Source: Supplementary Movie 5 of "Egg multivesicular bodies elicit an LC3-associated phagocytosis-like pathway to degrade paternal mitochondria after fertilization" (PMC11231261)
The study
The authors use live and fixed imaging of early fertilized Drosophila eggs to ask what happens to the paternal mitochondrion after the sperm enters, and which egg vesicles and membrane-trafficking components are involved. The fly sperm has a flagellum about 1.8 mm long, containing one long cylindrical mitochondrion, the mitochondrial derivative (MD).

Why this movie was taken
It examines the membrane lipid PtdIns(3)P in the egg. The mother supplies the reporter TagRFPt-2xFYVE, which binds PtdIns(3)P (magenta); the father supplies sperm whose MD is labelled with DJ-GFP (green). No knockdown is described for this movie. It is live confocal imaging of the anterior region of one egg, with eggs collected 0-15 min after laying. Large left panel: merge; upper right: PtdIns(3)P; lower right: MD. The dashed curve appears to trace the anterior egg edge; an arrow is added in the PtdIns(3)P panel at the start. The printed clock (hh:mm:ss) runs from 0:00:00 to 0:15:22, roughly 28 s per distinct frame (estimated). The scale bar length is not stated for this movie.

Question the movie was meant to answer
Where is PtdIns(3)P in the early fertilized egg relative to the sperm MD, and how do the two signals change over time?

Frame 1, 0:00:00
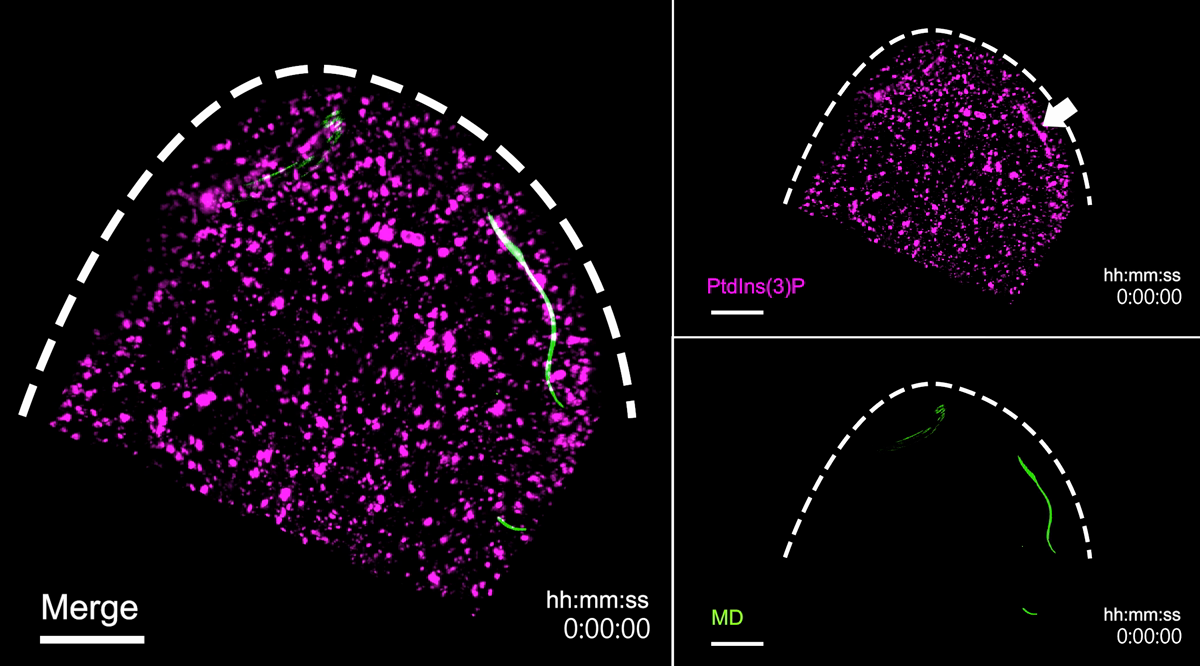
The fertilized fly egg is a single large cell that takes in nearly the whole sperm, including a flagellum whose mitochondrial derivative (MD) must be eliminated if mitochondria are to be inherited only from the mother. PtdIns(3)P, made mainly by the lipid kinase Vps34, marks early endosomes, parts of multivesicular bodies and some autophagic membranes, and recruits FYVE-domain proteins. Earlier work showed egg endocytic vesicles, including multivesicular bodies, engaging the fly MD shortly after fertilization. This movie asks whether PtdIns(3)P membranes do so, and what follows.

The egg is already packed with maternal PtdIns(3)P compartments, from fine puncta to large bodies and clusters, spread through the imaged cytoplasm. The DJ-GFP-labelled MD is still a smooth, continuous cord near the lateral cortex. A fainter stretch near the anterior tip and a short piece farther back are probably parts of the same long MD crossing the imaged volume, though breaks cannot be excluded.

PtdIns(3)P has already accumulated on the MD: the reporter forms a line along the lateral stretch (arrow), strong in its upper part and patchy toward its lower end. A continuous line suggests lipid on a membrane along the MD rather than chance overlap with puncta, but tightly packed vesicles could look the same at this resolution.

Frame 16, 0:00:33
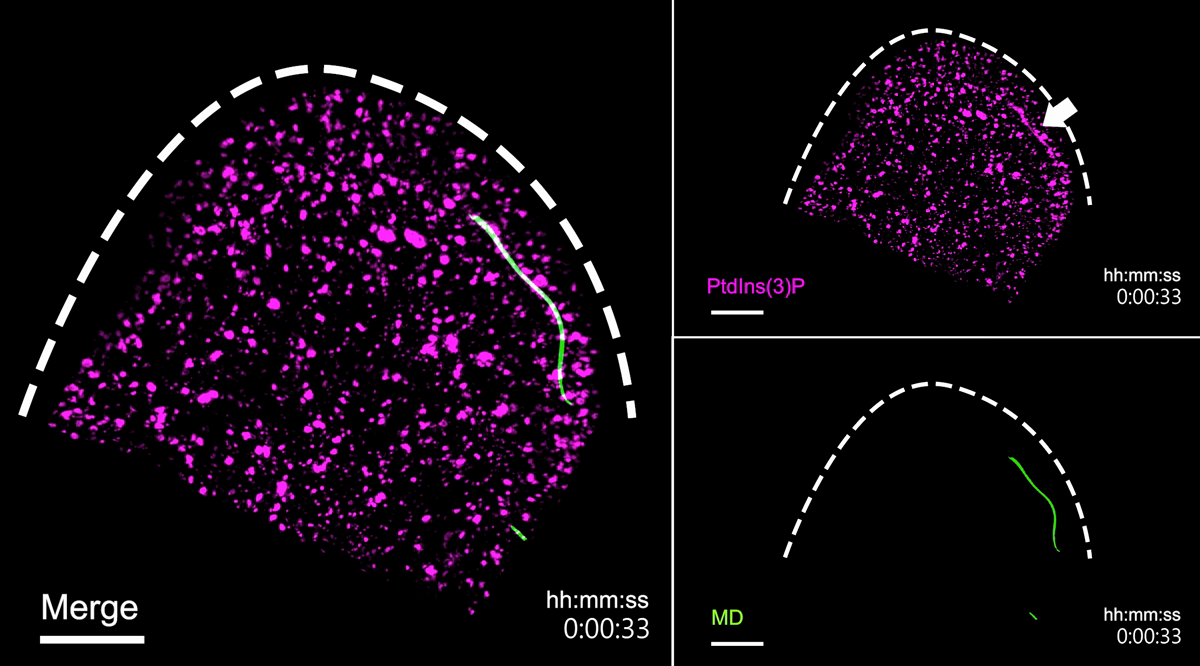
The PtdIns(3)P coat travels with the MD, which strengthens the case that the lipid sits on membrane attached to it. In about half a minute the anterior end of the lateral stretch shifts inward and its contour changes, while large PtdIns(3)P bodies deeper in the egg barely move. The reporter line follows the cord to its new position, which chance overlap with background vesicles would not do. Coverage remains uneven, strongest toward the anterior end. A coat of tethered vesicles would move the same way, so a continuous membrane is not yet proven.

The MD itself remains smooth and unbroken here. The faint stretch near the anterior tip has disappeared, together with the hazy PtdIns(3)P beside it. Loss of both signals this quickly suggests that the area drifted out of the imaged volume, probably with cytoplasmic or egg movement, rather than that the MD was degraded. The short posterior piece has also changed angle, as expected if the long flagellum is shifting through the optical section.

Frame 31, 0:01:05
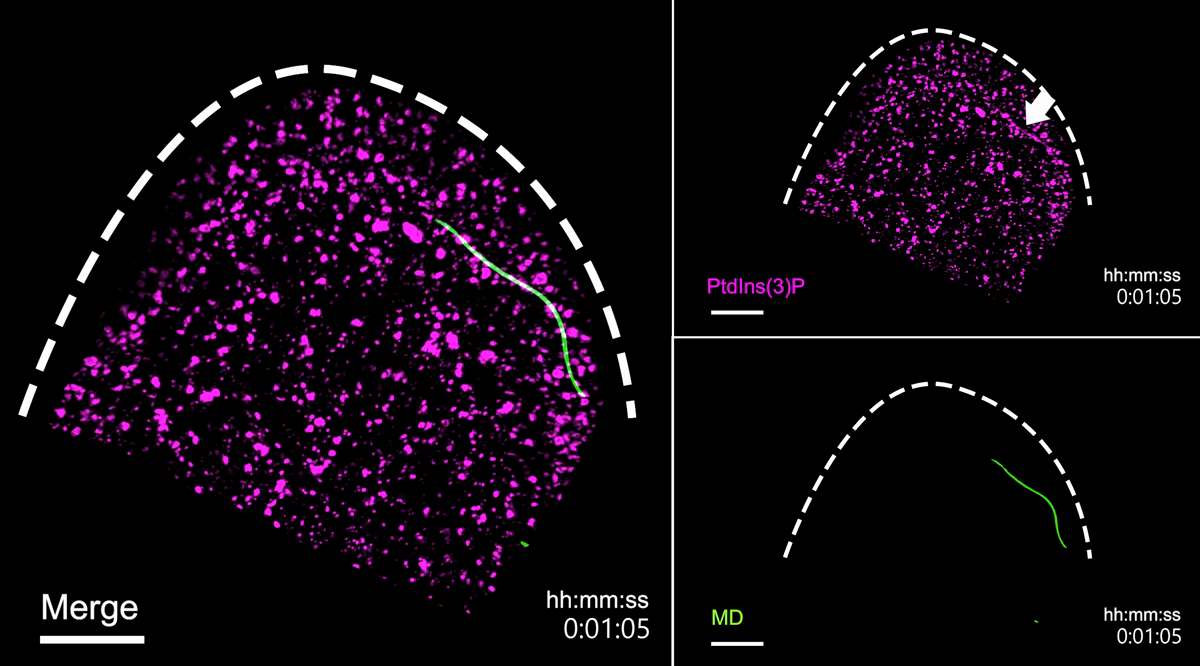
The MD keeps shifting, and its PtdIns(3)P signal goes with it, but the coat is now visibly discontinuous. The anterior end of the visible stretch has swung farther inward while its posterior end lies closer to the cortex. Large PtdIns(3)P bodies and clusters nearby hardly move, so bulk drift of the egg cannot explain this. The long flagellum is probably relaxing or being pushed through the cytoplasm, or sliding through the optical section so that a different length is in view.

PtdIns(3)P overlaps the MD in separate segments, and the anterior tip, previously well covered, now shows mostly DJ-GFP. The lipid may be lost or redistributed there, but a less coated part of the MD coming into view fits equally well. This patchiness leaves tethered vesicles or partial membrane sheets as plausible as one continuous envelope.

The MD remains unbroken. The posterior piece has shrunk to a dot, more likely leaving the section than being degraded.

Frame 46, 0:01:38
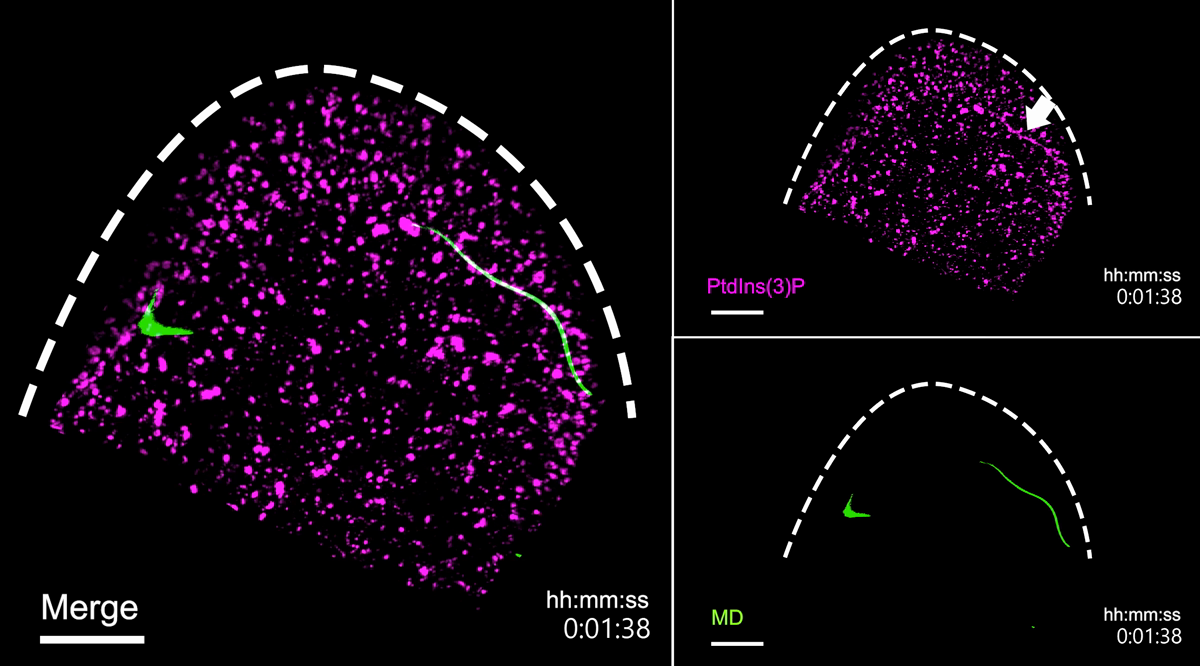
The MD is still shifting through the egg, and its visible anterior end now reaches a large PtdIns(3)P body that has hardly moved. The two signals overlap at this tip, so the MD may be touching the compartment, but they could also be passing at different depths. One frame does not show docking or fusion. The stretch remains smooth and unbroken, with PtdIns(3)P clearest along its middle and anterior parts, so the coat persists although the MD's position keeps changing.

A bright, V-shaped DJ-GFP signal has appeared near the opposite lateral cortex. Such a large amount of MD cannot have formed there in half a minute. It is probably a bend or loop of the same long MD entering the imaged volume, with its broad wedge perhaps blurred by movement during the scan. PtdIns(3)P lies beside and partly over its thinner arm, while the wedge shows little overlap. That could mean uneven coating, but swelling or fragmentation cannot be inferred from this shape alone.

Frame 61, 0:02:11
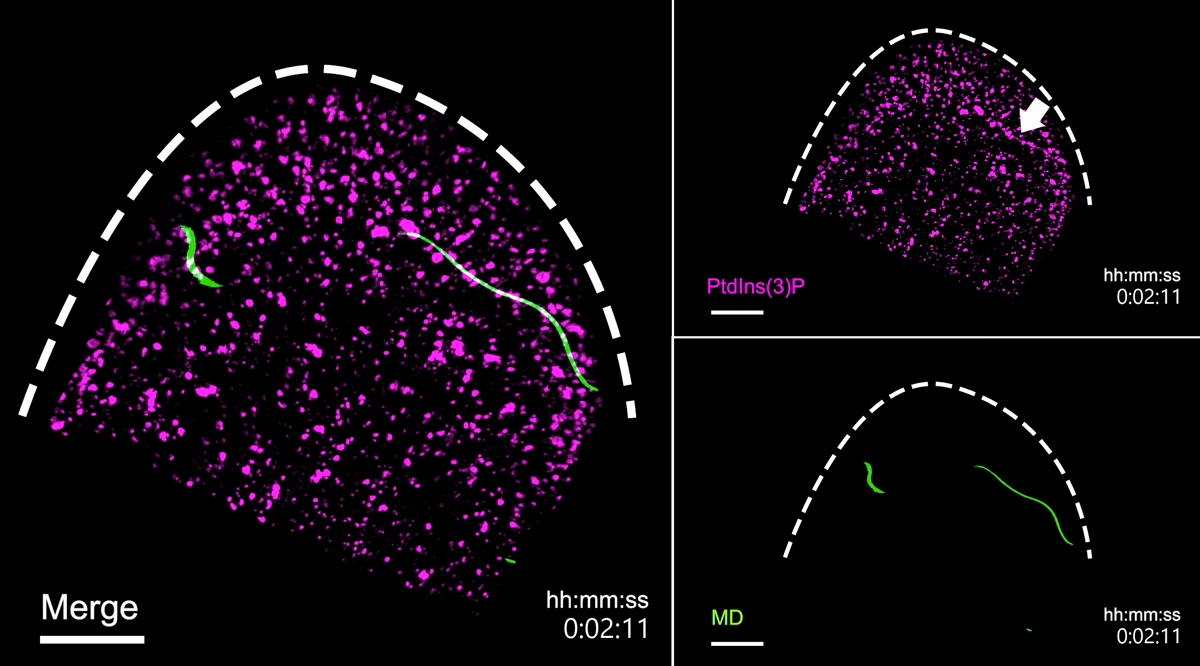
The MD stretch near the opposite cortex now appears as a slender, S-shaped cord, farther toward the anterior and deeper in the egg. A swollen or fragmenting mitochondrion would not regain such a cord-like form in half a minute, so the earlier wedge was probably a bend caught moving or seen obliquely. Nearby PtdIns(3)P bodies move much less, so this part of the MD is probably being carried or sliding independently, or a different length has entered the section. PtdIns(3)P overlaps its middle in short segments while both ends show mainly DJ-GFP. About a fifth of this length is covered, against a little under a tenth expected from crossing vesicles and with wide scatter, so these patches are only weak evidence of a coat here.

The first stretch is different: PtdIns(3)P still covers over 40% of it, about three times what chance overlap would give. Its inner part keeps easing posteriorward while its cortical part shifts much less, and its anterior tip now runs slightly past the large PtdIns(3)P body, which stays in place. This favours the MD sliding alongside the body over firm end-on docking, although a side contact remains possible.

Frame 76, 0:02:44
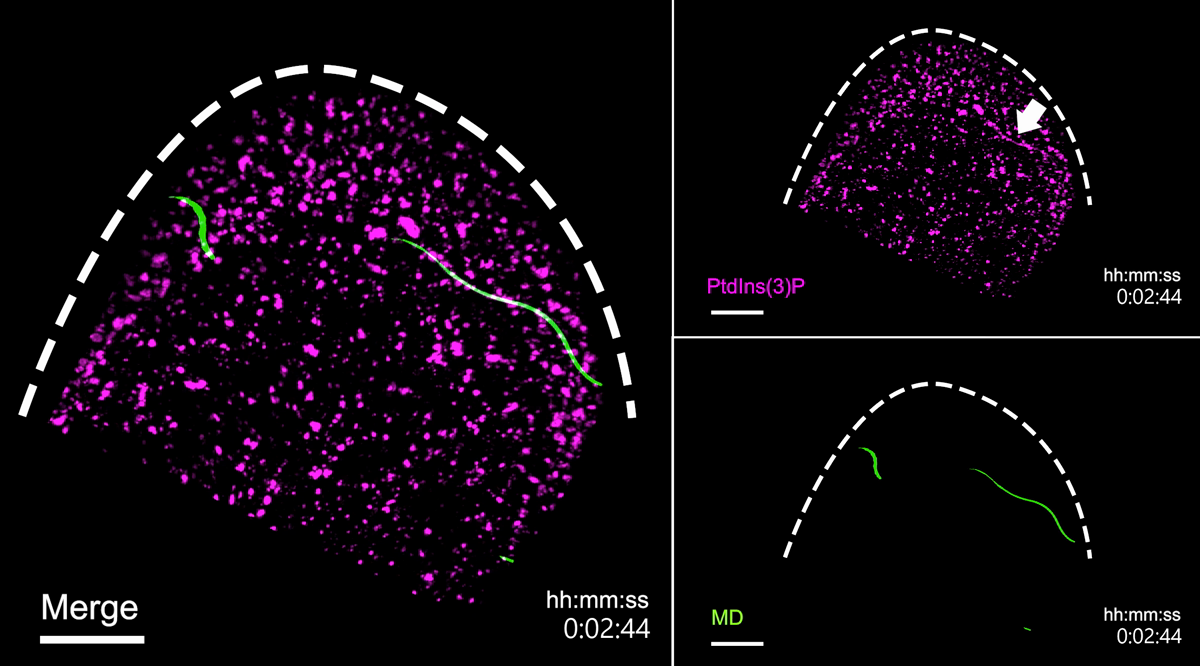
The MD has separated from the large PtdIns(3)P body beside its anterior tip. The body has stayed almost in place while the MD shifted slightly posteriorward and inward, opening a clear gap. Their earlier overlap was therefore a passing encounter, a loose contact or a crossing at different depths, rather than stable docking or fusion. The PtdIns(3)P on the MD itself behaves differently: it still follows the cord through its middle, so this pool is held more firmly than a vesicle that merely lies nearby.

Near the opposite cortex, the other MD stretch has changed from an S to a simple arc, with its anterior end now nearer the cortex. PtdIns(3)P, which had overlapped the middle, now marks mainly the posterior end, plus a small anterior spot. A coated segment may have slid toward the edge of the section, but vesicle rearrangement is also possible. Both stretches remain smooth, with no sign of fragmentation.

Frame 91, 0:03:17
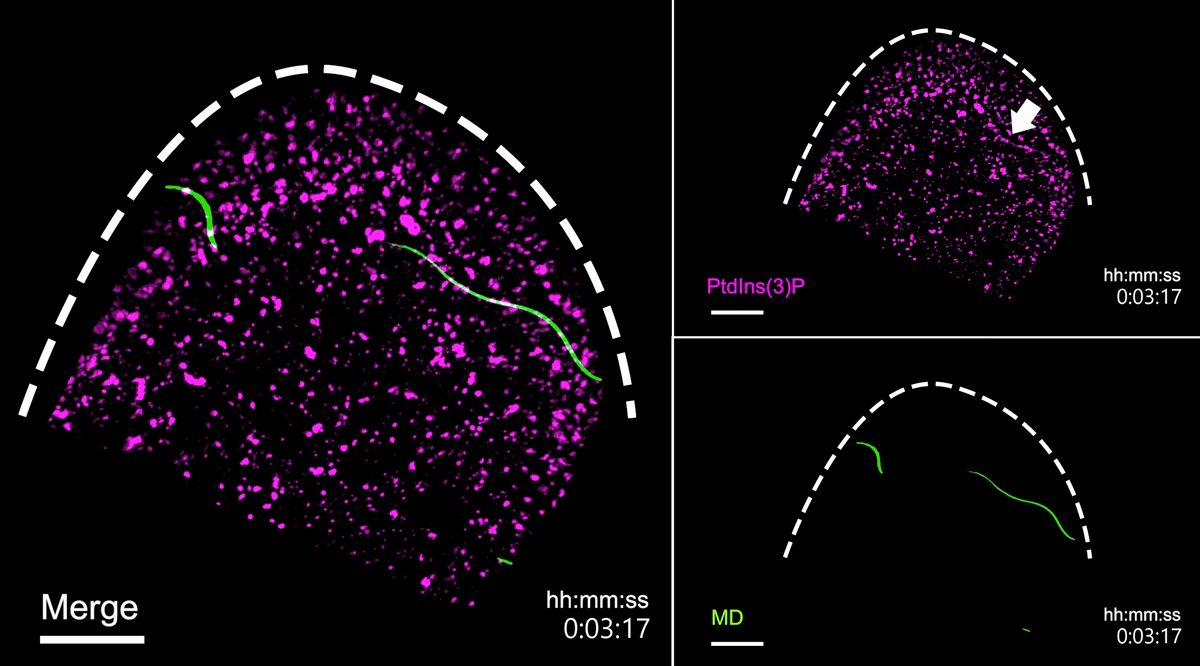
The egg's cytoplasm has begun to circulate. PtdIns(3)P bodies in the peripheral layer now stream anteriorward, while puncta in the deep cytoplasm stay put or drift slightly posteriorward. The MD near the opposite cortex lies in this moving layer and shifts anteriorward with it as it curves more tightly, so shared movement is no longer by itself proof of attachment. Its two bright PtdIns(3)P patches nevertheless move farther than neighbouring bodies, the posterior one several times farther, as membrane held on a bending cord would. More bare MD extends beyond the posterior patch, either because additional length entered the section or because the patch moved along the cord. With mainly DJ-GFP between the patches, this looks more like local contacts than a complete envelope, though thin membrane below detection could bridge them.

The first stretch has barely moved and keeps its PtdIns(3)P along the middle, with uneven brightness. Its anterior tip now reaches toward the smaller of the two neighbouring PtdIns(3)P bodies, but mere proximity does not show docking. Both MD stretches remain smooth and unbroken, so PtdIns(3)P association on the first has persisted for over three minutes without visible fragmentation.

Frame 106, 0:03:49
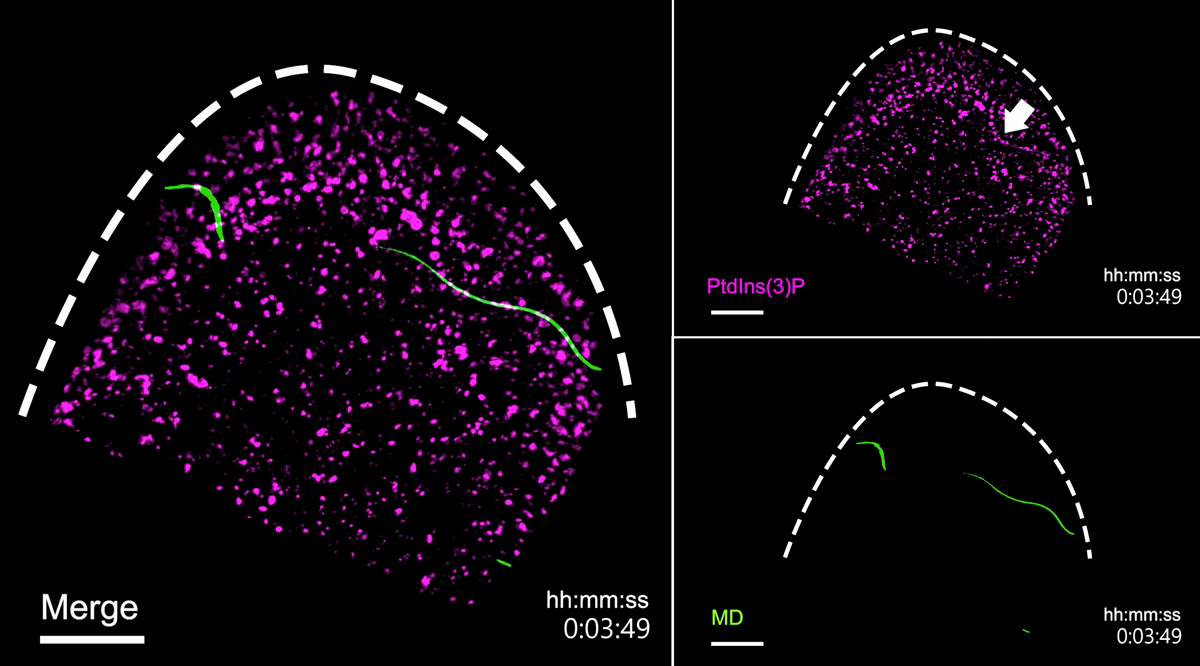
The peripheral layer of the egg is streaming anteriorward faster, and the MD near the opposite cortex is now carried with it. Over this half minute the cord, its PtdIns(3)P patches and the free bodies around them all move by about the same amount, so their joint movement says little about attachment. The cord bends more sharply, the anterior patch comes to sit at the bend with a longer bare length between it and the cortex, and the posterior patch is reduced to smaller spots, through vesicle rearrangement or a change in viewing angle. Slight widening at the bend could reflect a tilted cord and is not evidence of swelling.

The stream accompanies a larger change: the deep cytoplasm is losing its PtdIns(3)P bodies, which now cover less than half the area there that they did at the start, while the layer beneath the cortex keeps nearly all of its signal. Bodies are probably being carried or sorted outward, though a change of focal depth could contribute.

The first stretch keeps PtdIns(3)P along its middle. Its faint anterior tip extends beneath the smaller neighbouring PtdIns(3)P body, which lies in the still interior and barely moves, so sliding past fits better than end-on docking. Neither stretch is fragmenting.

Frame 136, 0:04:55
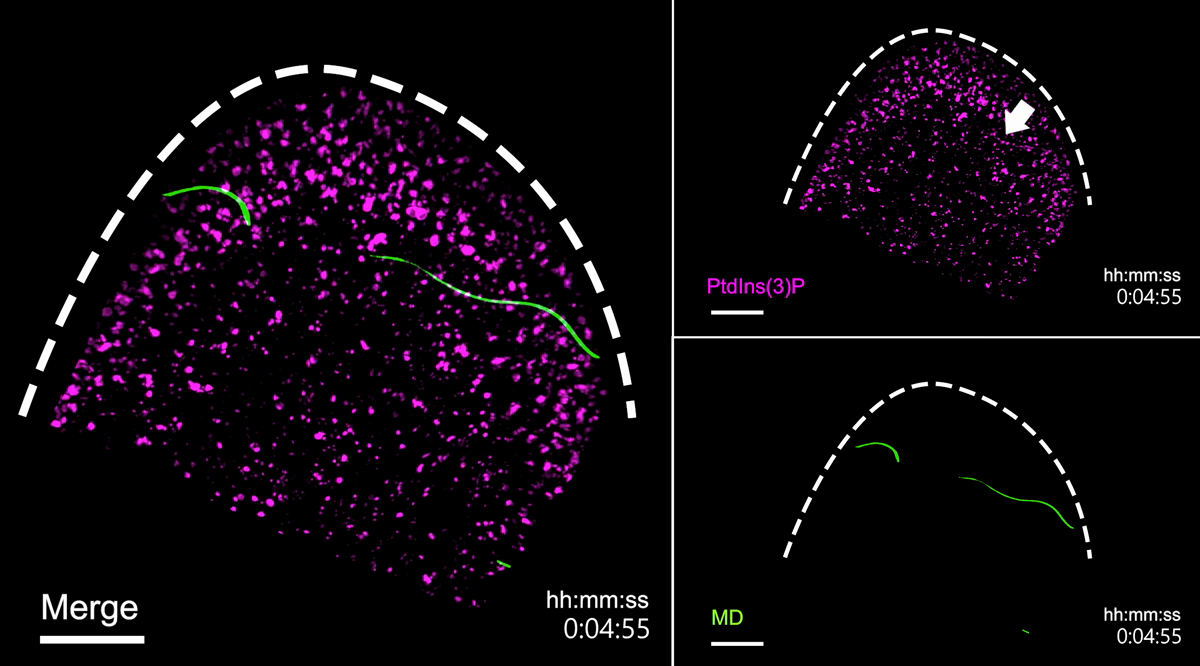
The MD near the opposite cortex is probably feeding through the cytoplasm and carrying PtdIns(3)P membrane along. Its end at the cortex stays almost fixed while the bend opens into a broader arc that reaches farther inward over about a minute. Free PtdIns(3)P bodies around it also stream forward and inward, but the anterior patch moves inward more than twice as far as they do, keeping pace with the cord's inner tip and leaving a longer bare stretch behind. A patch held on a sliding MD fits this best, although a changing tilt could contribute.

On the first stretch, PtdIns(3)P has become weaker and more punctate, covering about a seventh of its length, with small spots separated by mainly DJ-GFP-labelled MD. Membrane could be leaving, losing its lipid or gathering into spots. General bleaching is unlikely to be the main cause, because bodies in the layer beneath the cortex are as bright and abundant as at the start. DJ-GFP stays continuous, so the weaker lipid signal does not coincide with MD breakup. Peripheral bodies stream anteriorward past the cortical part of this stretch, which lags behind them, while its inner tip slides farther past the smaller neighbouring body in the still interior.

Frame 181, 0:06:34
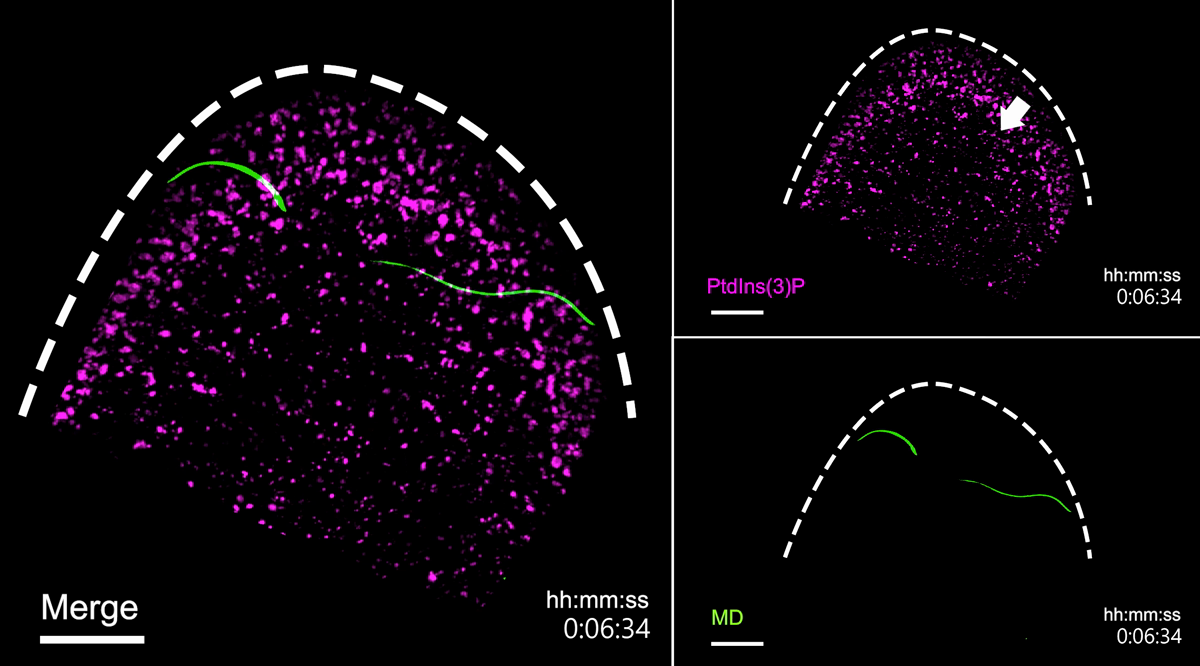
The egg's peripheral layer keeps streaming anteriorward, strongest toward the end of this interval, and the MD moves within it. Near the opposite cortex, the MD reaches farther inward while its cortical end moves much less, in keeping with continued feeding into the section. It briefly looks thick and ragged, then regains a smooth arc within about half a minute. That reversal fits movement during scanning or overlapping loops better than swelling or splitting. PtdIns(3)P advances with the inner part of this arc, about three times as far inward as the free bodies beside it, and now covers a short segment just behind the mostly bare tip. This is the clearest sign that some membrane is held on this stretch, though additional vesicles may also have joined it.

On the first stretch, the cortical end swings anteriorward in the direction of the stream while the inner tip, in the quiet interior, stays nearly still. PtdIns(3)P remains as small, separated spots and does not regain its earlier near-continuous line. Their total is now close to what vesicles crossing by chance would give. Release and lipid turnover remain possible; bleaching is less so, because the surrounding peripheral bodies have kept their brightness. The DJ-GFP-labelled cord is still unbroken. The posterior piece has nearly vanished, probably by leaving the section.

